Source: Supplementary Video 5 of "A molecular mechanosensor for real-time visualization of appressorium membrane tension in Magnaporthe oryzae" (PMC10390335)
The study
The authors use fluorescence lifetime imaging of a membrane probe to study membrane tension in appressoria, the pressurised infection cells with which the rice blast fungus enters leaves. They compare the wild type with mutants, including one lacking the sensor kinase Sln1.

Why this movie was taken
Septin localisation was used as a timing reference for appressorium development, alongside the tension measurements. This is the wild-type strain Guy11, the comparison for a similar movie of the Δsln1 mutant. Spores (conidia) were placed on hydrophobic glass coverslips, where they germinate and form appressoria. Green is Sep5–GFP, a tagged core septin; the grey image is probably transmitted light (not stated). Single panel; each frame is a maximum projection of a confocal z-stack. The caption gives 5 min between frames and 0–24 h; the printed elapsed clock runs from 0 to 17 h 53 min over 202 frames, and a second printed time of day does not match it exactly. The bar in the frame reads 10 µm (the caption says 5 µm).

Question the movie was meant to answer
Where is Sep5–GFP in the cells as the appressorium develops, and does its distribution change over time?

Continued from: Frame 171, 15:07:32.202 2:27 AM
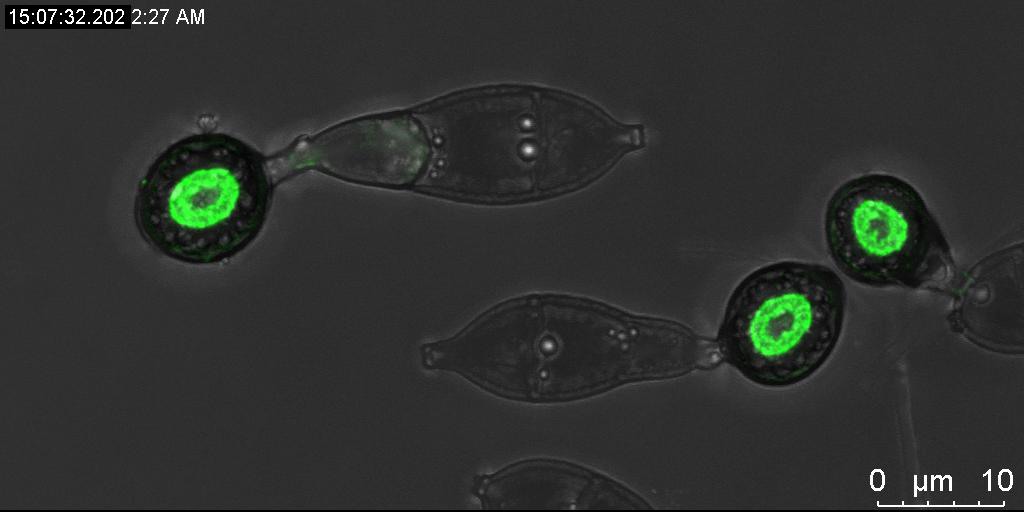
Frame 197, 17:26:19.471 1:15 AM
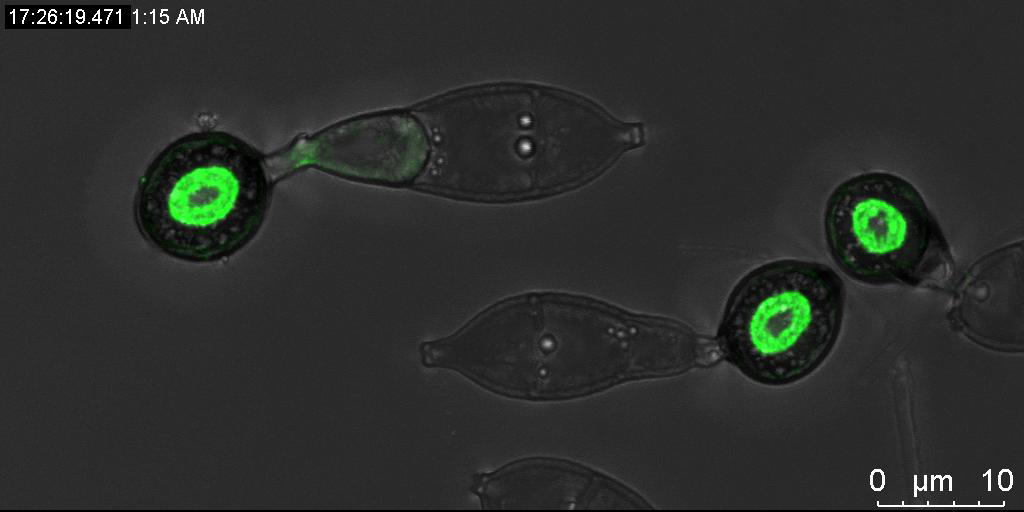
The youngest appressorium catches up with its older neighbours, as its Sep5–GFP ring opens around an irregular but clear centre. Clearing continues from the previous hours and speeds up after about 16 h, taking the centre from roughly a third to a fifth of the band's brightness, the same as the oldest cell. The outer edge holds near 4.3 µm, so septin is probably being removed centrally or incorporated into the band. The other two rings keep their oval openings. All three bands look brighter and smoother from about 17 h, but a simultaneous focus change makes that poor evidence of added septin. No peg is visible, and the rings alone do not reveal whether turgor is at its maximum.

In the upper spore's germinated cell, signal goes on rising, about doubling at the base of the germ tube, and it spreads from patches near the bulging septum into a continuous lining along the cell's edge around a dimmer interior. A large vacuole may be pressing cytoplasm outward, with some septin at the cortex. That organised pattern and the maintained bulge favour a living compartment over diffuse autofluorescence, without excluding it.

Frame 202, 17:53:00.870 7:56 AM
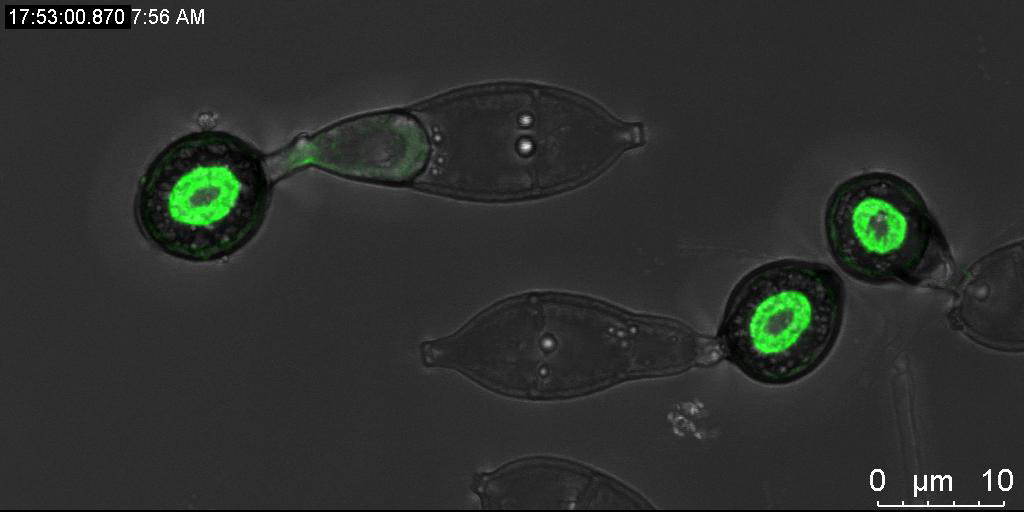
The three appressoria end the movie still holding their septin rings, more than seven hours after the two older ones opened. Outer edges and openings stay constant, and the changing strands in the youngest ring's centre are no larger than frame-to-frame flicker. Septin has therefore gone from growing tip and cortex to a filled, presumably basal disc, and finally to a persistent annulus. No peg is visible, so the rings may be poised for penetration, but neither turgor nor membrane tension can be read from them.

In the upper spore's germinated cell, faint signal increasingly outlines a smooth oval interior, clearest in the last two frames, while the septum still bulges. A large vacuole surrounded by a thin cytoplasmic layer would explain this and favours a living cell, although autofluorescence remains possible. In other work the spore cells die in sequence from the stalk end and only the appressorium nucleus remains by 24 h [PMC12089313], so this last cell may simply be late. If it is alive, its appressorium formed a stable ring after losing only the other two spore cells.

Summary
On a hard surface, a rice blast germ tube stops extending, swells into an appressorium and, from other work, builds turgor while septins scaffold the pore where a peg emerges. Three germlings followed this course with staggered timing. Sep5–GFP began in growing germ tubes and tips, then spread through the swellings as growth became all-round (about 0–1.5 h). Neck bands appeared and vanished between about 1 h 47 min and 3 h 34 min, probably during septum formation, and a central disc gathered as the cortical rim faded. Cell margins darkened between about 3 and 6 h, consistent with melanisation or wall thickening. Each disc then contracted by roughly 20% while its cell kept its outline: the lower at about 5–6 h, the upper at about 5.7–7 h and the youngest at about 6.4–8 h. Each thinned centrally soon afterwards. Distinct openings appeared at about 8 h 40 min in the lower cell and 10 h in the upper. Clearing went on gradually, and the youngest matched the oldest only by about 17 h. The rings persisted to 17 h 53 min. Meanwhile the stalk-end and middle cells of both complete spores lost pressure in turn between about 6 and 8 h, without their walls collapsing. No peg was visible.

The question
The movie answers clearly that Sep5–GFP changes distribution, and partly where it ends up. Septin is in the tube and tip at 0 h, and at 2 h 13 min it forms a disc in the lower cell while still filling the other two swellings. All three cells have filled discs at 4 h 43 min. Rings are present at 12 h 49 min, incomplete in the youngest, and in all three at 17 h 53 min. The maximum projection cannot place the ring at the base, clipped brightness could hide fine structure, and no marker shows the pore, actin or tension. Only three wild-type cells were followed. In the one Δsln1 cell of the companion movie the disc also contracts, from about 7.5 to 4 µm by 13 h, but stays filled to 22 h, so central clearing is the step that differs.

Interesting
First, neck septin disappeared as or before the compact disc formed in all three cells. Septation may permit basal assembly, or both may follow one clock. I am fairly sure of the order, but not of the link. Wall and membrane dyes could time closure, and blocking septation could test dependence.

Second, contraction and opening were separate steps: each disc first shrank, then cleared from the centre over hours with its outer edge fixed, while the band modestly brightened as openings formed. From other work an F-actin ring drives disk contraction and remodelling [PMC10881174]. I am confident of the two steps, but not whether central septin is lost or moves outward. Unsaturated z-stacks with photoconverted Sep5 and an actin marker could separate these.

Third, bowing septa suggest that spore cells fail from the stalk end inward, as known from other work [PMC12089313], and each disc began thinning at about the time its spore's middle cell was failing. The upper spore's germinated cell kept a bulging septum and a rising, later cortical signal to the end, so complete spore death may not be needed for a stable ring. Confidence in the order is moderate, and in that cell's survival low to moderate, because autofluorescence is possible. A viability dye, spectral imaging and an untagged control would help, as would laser ablation of single spore cells before ring opening.

